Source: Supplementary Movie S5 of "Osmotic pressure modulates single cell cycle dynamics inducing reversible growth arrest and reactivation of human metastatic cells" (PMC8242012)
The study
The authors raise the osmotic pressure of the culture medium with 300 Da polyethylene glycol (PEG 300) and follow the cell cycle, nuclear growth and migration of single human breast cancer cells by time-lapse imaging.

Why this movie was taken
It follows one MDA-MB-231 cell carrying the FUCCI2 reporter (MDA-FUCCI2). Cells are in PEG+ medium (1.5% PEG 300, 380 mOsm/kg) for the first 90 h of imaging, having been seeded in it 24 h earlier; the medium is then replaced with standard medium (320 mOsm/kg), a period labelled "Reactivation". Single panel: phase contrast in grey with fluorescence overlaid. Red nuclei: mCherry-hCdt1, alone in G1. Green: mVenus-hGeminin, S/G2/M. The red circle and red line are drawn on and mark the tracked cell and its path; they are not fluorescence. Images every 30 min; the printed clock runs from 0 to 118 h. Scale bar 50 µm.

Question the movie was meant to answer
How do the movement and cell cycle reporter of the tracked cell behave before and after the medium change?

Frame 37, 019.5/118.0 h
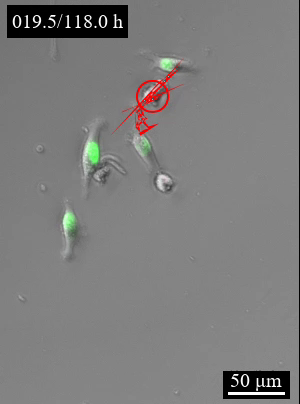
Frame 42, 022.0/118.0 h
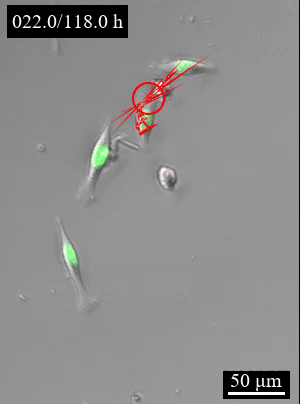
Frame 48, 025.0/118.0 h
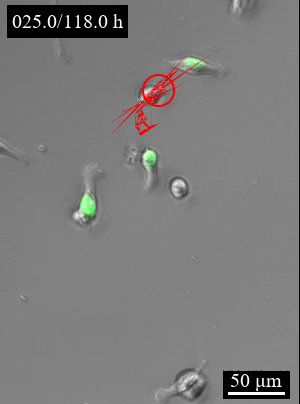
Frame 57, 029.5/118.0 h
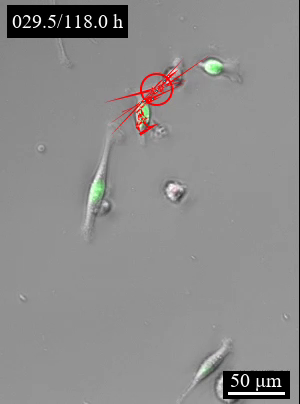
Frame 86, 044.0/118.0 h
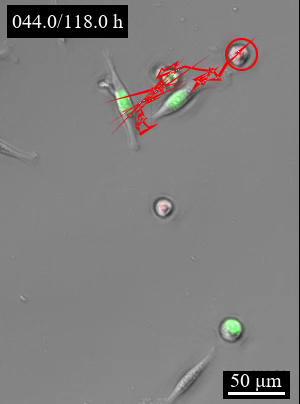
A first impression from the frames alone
A spread, undivided cell appears to lose and then regain mVenus-hGeminin. Frames: signal falls by more than half from 29.5 to 32.5 h without rounding, and a spindle very probably the same cell regains it from 36 to 44 h. Inference: APC/C-Cdh1 reactivation outside mitosis, possibly a G2 exit or endocycle under crowding stress. This would make mVenus loss an unreliable division mark. The re-acquired identity is the weak point.

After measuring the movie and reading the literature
Flat, undivided cells lose an S/G2 marker
In mildly concentrated medium, three breast cancer cells lost their green S/G2 marker while flat and undivided, and one of the three, followed through a crowded patch, later made it again.

The first reader saw a brightly green neighbour of the tracked cell lose its S/G2 marker while flat, and regain it. The pixels bear this out, but the cause is untested: there is no APC/C sensor, no DNA measure and no usable control rate.

From about 28.5 h the nuclear mVenus signal of cell A falls by over 90% in about four and a half hours (25,090 to 2,069, frames 54-63). It stays spread and single, its nucleolus stays sharp, and no green enters its cytoplasm. A neighbour measured the same way shows no such fall, so focus or lamp is unlikely. A true division in the same movie looks different: the cell rounds, loses green within one frame and gives two daughters.

A then passes through a cluster. One dim cell goes in and one dim spindle comes out, with the others accounted for, and the nucleus that brightens has the same two round nucleoli. I rate identity at about 90%. Green is fully back by about frame 110.

The loss is not unique. In movie S4, the same condition, two more cells lose green while flat and keep a single red nucleus. That makes three cells in two movies. Neither S4 cell was seen to turn green again, so the return rests on A alone, one of three. One S4 record has a missing red frame, and S4 is clipped.

The best reading is exit from S/G2 without mitosis, probably through APC/C-Cdh1; the protease is inferred. A second round of replication is not shown, and nuclear area, at 1.0-1.1 times, speaks against clear growth. A's later fate, a large round stage and then a many-lobed nucleus without visible division, resembles mitotic slippage, though medium change and debris contact weaken it. Crowding is not supported as the trigger.

The paper does not describe this. All six figures were viewed; its three classes are timed from birth, and no green trace falls from an S/G2 level without division. It does report more p21-positive cells in PEG+, which fits. The phenomenon is known: mVenus-geminin is degraded without mitosis in cyclin E-driven bypass (PMC7619399), and MDA-MB-231 cells endocycle or slip after genotoxic drugs (PMC12871375). What may be new is only the mild osmotic setting. The practical point holds within these three cells: a fall in mVenus alone does not prove division.

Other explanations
Different cells before and after the cluster (A), about 10%: overlap at frames 64-68; against it, the cell census and nucleoli. The undivided loss over frames 55-63 would still stand.
Focus, exposure or display scaling, under 3% for A: sharp nucleolus, neighbour without the trend. For the S4 pair the clipped display distorts the shape of the fall, but full loss with the red nucleus kept is seen; the missing red in frame 166 weakens the second cell.
Nuclear envelope rupture with leak and re-import, about 4%: no cytoplasmic rise, slow onset, total signal lost; a thin diffuse signal could escape an 8-bit movie.
Missed fast mitosis, under 3%: one continuous spread cell, graded loss at 30 min steps. A division with later fusion of daughters is not seen.
Stopped synthesis with ongoing turnover, without APC/C activation, about 8%: needs an unusually short reporter life; cannot be excluded without a sensor.
A background feature of this line, unrelated to osmotic stress: not excluded, since no control rate could be made.

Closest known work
Nearest, PMC7619399 (passages opened): FUCCI in U2OS and RPE1; with cyclin E, about one third of cells degrade mVenus-geminin without mitosis, through p53/p21 and APC/C-Cdh1, and most then enter another S phase. Same reporter behaviour; different cells, trigger and p53 status.
PMC12871375 (passages opened; preprint): breast cancer lines including MDA-MB-231 under genotoxic drugs endocycle from G2 or slip from mitosis; MDA-MB-231 is the exception to the p53-mutant bias to endomitosis. Same line, both routes; different stress.
PMC12316910 and PMC5418196 (abstracts only): G2 damage, p21 and cyclin destruction, with bypass or senescence.
PMC7215480 and PMC9960874 (abstracts only): slippage and giant cells in MDA-MB-231 after doxorubicin.
What is left as new: only the setting, mild hyperosmotic medium without a DNA-damaging drug. Three searches found no report of it; absence in this open-access title and abstract search is weak evidence.

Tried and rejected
Nuclear area as a sign of DNA doubling: came out against, or at best neutral (about 1.0-1.1 times). mCherry as a G1 test in A: uninformative, since it is invisible in the true daughters of the control division too. Automated screen of S1 and S4: mostly swaps, overlaps, clipped display or ordinary mitoses; it gives no rate. A third S4 object at (603,66) lost green in one frame without dividing and was not counted, since it could be a display or dead-cell effect. Crowding as trigger: A was dimming at frames 56-61 while touched only by debris, and the S4 cells stood apart, so not supported. Intensities after frame 151 are not compared directly with earlier ones.

